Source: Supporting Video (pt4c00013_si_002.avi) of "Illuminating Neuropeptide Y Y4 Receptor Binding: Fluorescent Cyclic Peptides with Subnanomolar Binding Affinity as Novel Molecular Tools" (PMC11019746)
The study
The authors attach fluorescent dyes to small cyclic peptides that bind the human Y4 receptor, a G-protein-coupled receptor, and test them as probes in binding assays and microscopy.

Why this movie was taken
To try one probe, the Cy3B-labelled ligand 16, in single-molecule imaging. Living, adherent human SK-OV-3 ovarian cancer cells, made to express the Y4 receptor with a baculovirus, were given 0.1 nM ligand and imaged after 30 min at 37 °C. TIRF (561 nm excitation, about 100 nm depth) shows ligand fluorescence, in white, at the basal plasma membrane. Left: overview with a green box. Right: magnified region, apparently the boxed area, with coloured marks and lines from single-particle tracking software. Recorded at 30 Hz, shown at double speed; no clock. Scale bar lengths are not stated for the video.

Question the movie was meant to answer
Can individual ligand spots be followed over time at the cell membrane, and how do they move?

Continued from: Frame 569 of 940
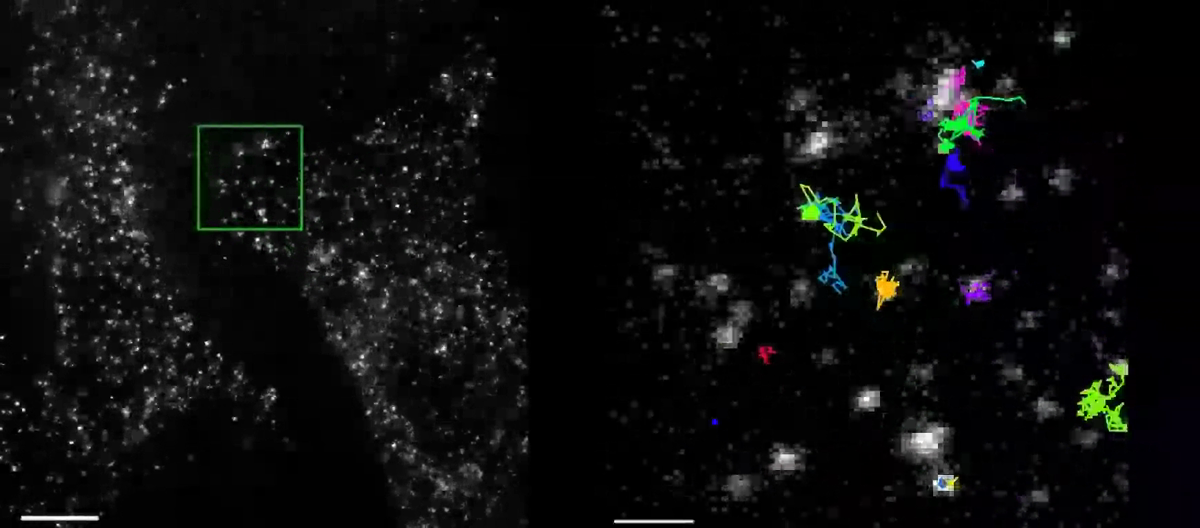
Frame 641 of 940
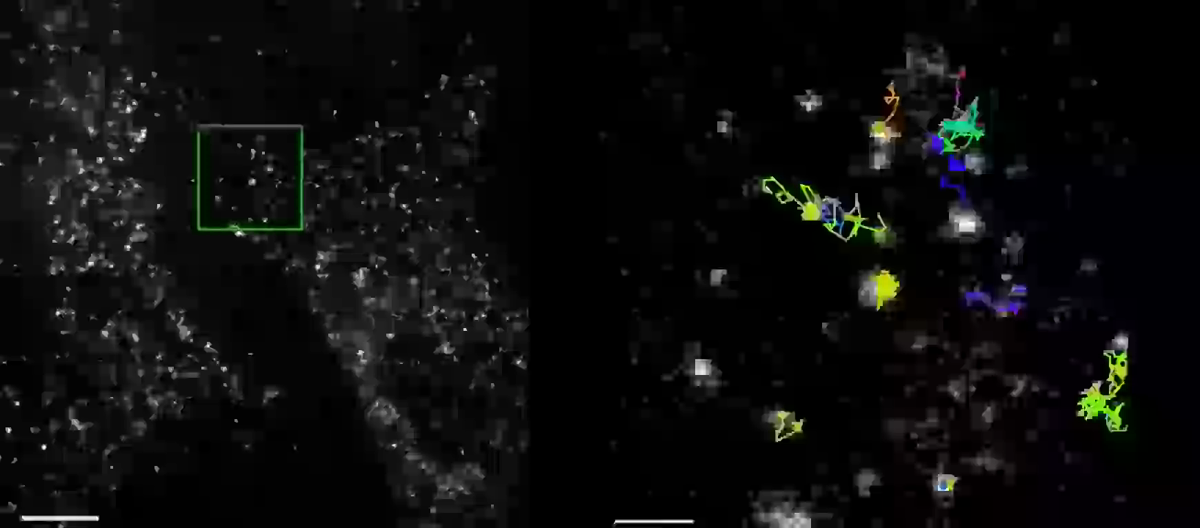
Ligand-bound complexes are leaving one slow zone and settling in another, over about 2.4 seconds if every camera frame was kept. The complex confined right of the central tracks slips sideways within about 0.4 seconds, then lingers in a second patch, with fluorescence there for part of the interval. A newly followed complex left of the upper group descends, then hovers at the lower end of its path. This pattern suits "hop" diffusion between cortical actin compartments, although an unconfined random walk can also pause.

The path held at the central patch for about five seconds runs outward late. Just before, a brighter spot comes in from outside, touches the patch and moves off with the new path within about 0.3 seconds. The dim complex that had been followed there may therefore not have escaped: the link probably jumped to this passing neighbour. At the neighbouring small patch fluorescence returns, through re-entry, dye recovery or another ligand.

The final sparser overview coincides with an abrupt video-compression blur that recurs at regular intervals, so it does not show ligand loss.

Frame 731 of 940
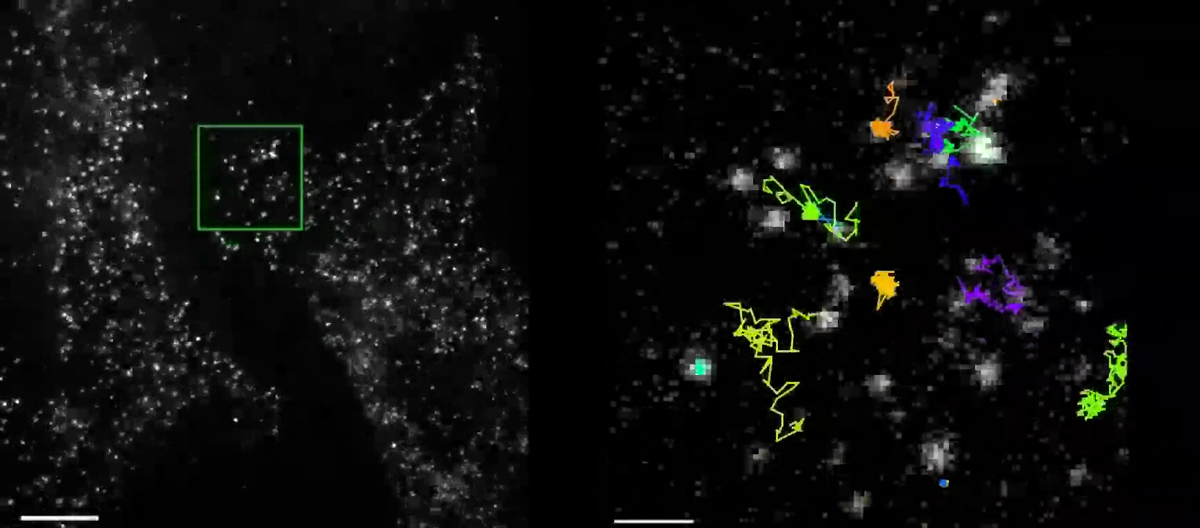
A newly followed ligand-bound complex at lower left alternates between wide and local motion, over about three seconds if every camera frame was kept. It leaves a small patch, travels upward within about half a second, then recrosses an upper zone for roughly two seconds before escaping sideways, with fluorescence at its tip. Such alternation fits a receptor hopping between leaky actin corrals; the turns argue against motor transport.

A few spot widths away, a spot that had just drifted in now stays put throughout, though it gains a track only near the end. Moving first and then stopping looks like capture of a mobile receptor, perhaps by a coated pit or scaffold, and makes ligand stuck to the glass less likely there, provided both are the same complex.

The lower-right fixed complex, held for over 21 seconds, goes dark almost at once, within about 0.07 seconds, and apart from a brief flicker stays dark. So abrupt a loss in place suits dye bleaching or unbinding. The complex left of the upper group fills a compact patch before its track stops, and the one right of the central tracks loops upward, then also stops.

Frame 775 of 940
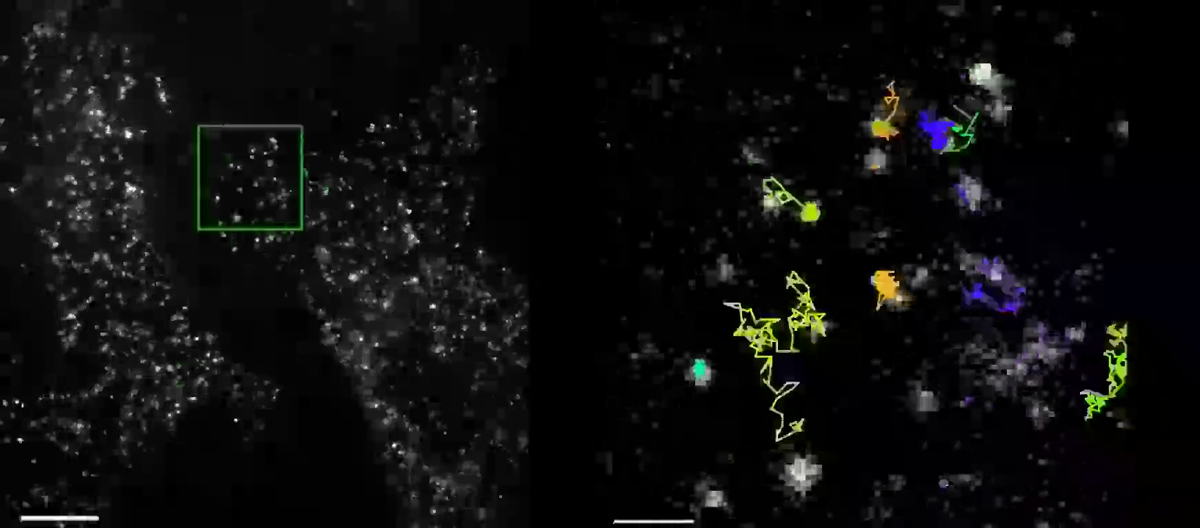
The lower-left ligand-bound complex settles in a new membrane patch after its sideways escape, then leaves it and comes back, over about 1.5 seconds if every camera frame was kept. It hovers for roughly half a second with fluorescence on the growing path, climbs within about 0.3 seconds, then turns and descends to end near where it had hovered. Quick exits and returns between slow phases again suit a receptor diffusing through leaky actin corrals, and the reversal gives no hint of motor transport. A random walk can revisit places too, so this is not proof of a barrier.

Its captured neighbour, steadily bright before, drops to about half its brightness and repeatedly fades and recovers at one site. Cy3B blinking in a held complex is the simplest reading. Loss of one of several dyes there would also fit, as would ligand rebinding.

Elsewhere most tracks only lose their oldest segments while unlinked spots still move nearby, so tracking captures a minority of the complexes. The smeared fluorescence below the right-hand loop follows renewed compression blur and is not evidence of clustering.

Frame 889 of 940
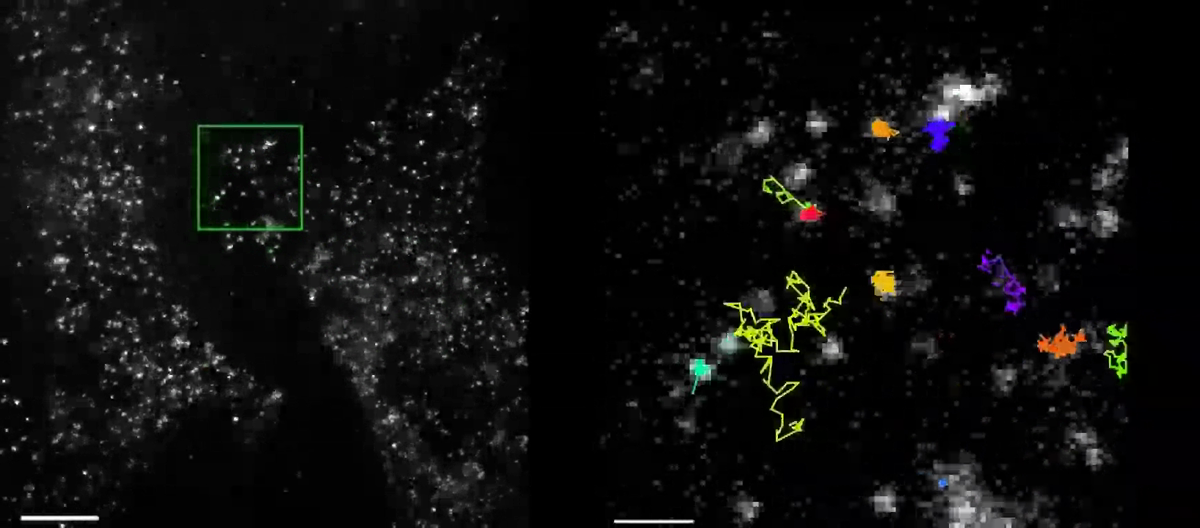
Ligand-bound complexes again slow at membrane sites used before, over about 3.8 seconds if every camera frame was kept. A newly followed complex settles on the small central patch, where three earlier tracks had lingered, and stays there to the end. Reuse so long after the earlier visits suggests a lasting local trap, such as a coated pit or actin corral. Faint fluorescence does sit on the patch for much of the time, but brighter spots pass beside it, so some links could belong to neighbours.

Another complex, inward from the right margin, spreads sideways over about two seconds, then recrosses the same narrow zone, as in loose confinement. The lower-left complex steps outward within about 0.6 seconds before its track stops, through bleaching, unbinding or lost linking.

Its nearly immobile neighbour gains one short downward excursion. Its fluorescence weakens while another spot lies nearby, then returns centred on the site. Blinking in a held complex still fits, but the excursion could be a mistaken link and does not establish escape.

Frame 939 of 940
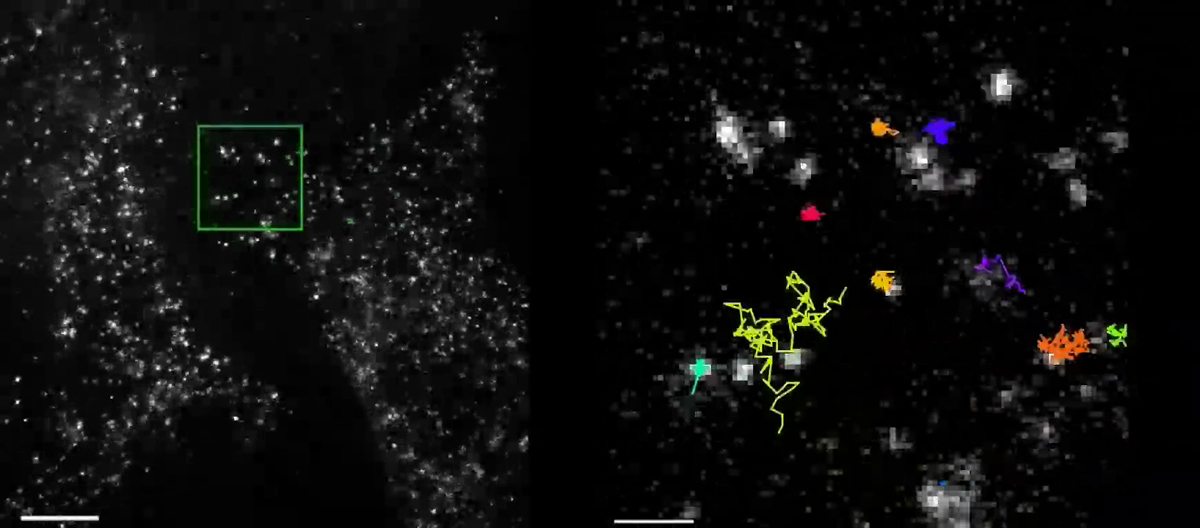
Slow and mobile ligand-bound complexes still coexist in the same stretch of membrane, over about 1.7 seconds if every camera frame was kept. The complex inward from the right margin keeps recrossing its zone but widens it, with fluorescence at the lower edge late on, as expected for a leaky actin corral or slow diffusion. At lower left, the nearly immobile spot stays on its site with varying brightness, about ten seconds after it stopped there, while neighbours a few spot widths away keep rearranging. This again points to local holding there.

At the reused central patch, faint fluorescence persists for much of the interval and the path fills without spreading, so a held complex is likely. Its light is gone at the very end, through bleaching, unbinding or escape.

Individual complexes can therefore be followed for seconds, with mixed mobility, but the movie alone cannot identify the traps or prove Y4 binding.

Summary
The Y4 receptor is a G-protein-coupled receptor embedded in the fluid plasma membrane. Bound Cy3B-peptide should mark its position, because free ligand moves too fast to form sharp spots at 30 Hz. Times below assume every camera frame was kept. From the start, ligand spots fill the basal footprints of SK-OV-3 cells and largely spare the gap between them, as expected for cell-associated ligand.

During the first 4.5 seconds, some complexes wander along folding paths, others recross small patches, and two stay fixed. By 9 to 14 seconds, confined complexes escape or new ones settle. One travels to a central site about 11 seconds in and then hovers there. At about 21 seconds a drifting spot appears to stop and stays put for ten seconds. From 21 to 26 seconds, others alternate between local and wider motion. At 31 seconds, slow and mobile complexes still coexist.

Thermal diffusion through a membrane with leaky, temporary traps explains this best. Cortical actin or coated pits are plausible traps, but neither was labelled. Tracks end through bleaching, unbinding or lost linking.

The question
Partly. Individual ligand spots can be followed, many for seconds, most convincingly where they are sparse: the lower-left complexes in frames 81–279 and 641–775. They move by irregular, back-folding steps, with local hovering and occasional escapes (frames 135, 335 and 407). A few are immobile: two from the start, lasting about 9 and 21 seconds, and one from frame 641 to the end. No track shows sustained directed transport.

Crowding in the upper group makes identities uncertain (frames 81 and 569), and most spots are never tracked. Fixed spots go dark abruptly, as one or a few dyes would, but without clean intensity steps from raw data a spot cannot be called one molecule. The stated scale is missing, so I give no diffusion coefficient. Without a blocked or receptor-free control, Y4 binding remains an inference.

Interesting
Several tracks settle successively at the same membrane sites: four at the central patch (from about frames 200, 345, 450 and 805) and two at the small patch right of it, nearly ten seconds apart. Persistent local traps could cause this. My confidence is moderate at best, since crowded links can mix identities. Co-imaging clathrin and actin, then perturbing each, would test it.

Fixed spots switch off and on in place. The lower-left one goes dark near frame 279 and relights for about 0.7 seconds at frames 311–333. The lower-right one blinks off for about 0.1 seconds near frame 512 and goes dark at 647. Dye blinking, repeated binding or glass-stuck peptide could explain this. I am sure of the switching, unsure of its cause. Compare ligand on bare glass, receptor-negative cells, cells blocked with excess pancreatic polypeptide, and different laser powers.

Spot number hardly falls: about 400 are detectable in the overview at the start and about 370 to 380 at the end, although many tracks last only seconds. Fresh binding, lateral arrival or dye recovery may replenish visible ligand, or tracking may simply fail early. My confidence is moderate, because compression briefly lowers the apparent count at regular intervals and display scaling is unknown. Count spots in raw data with and without ligand washout, across excitation powers.

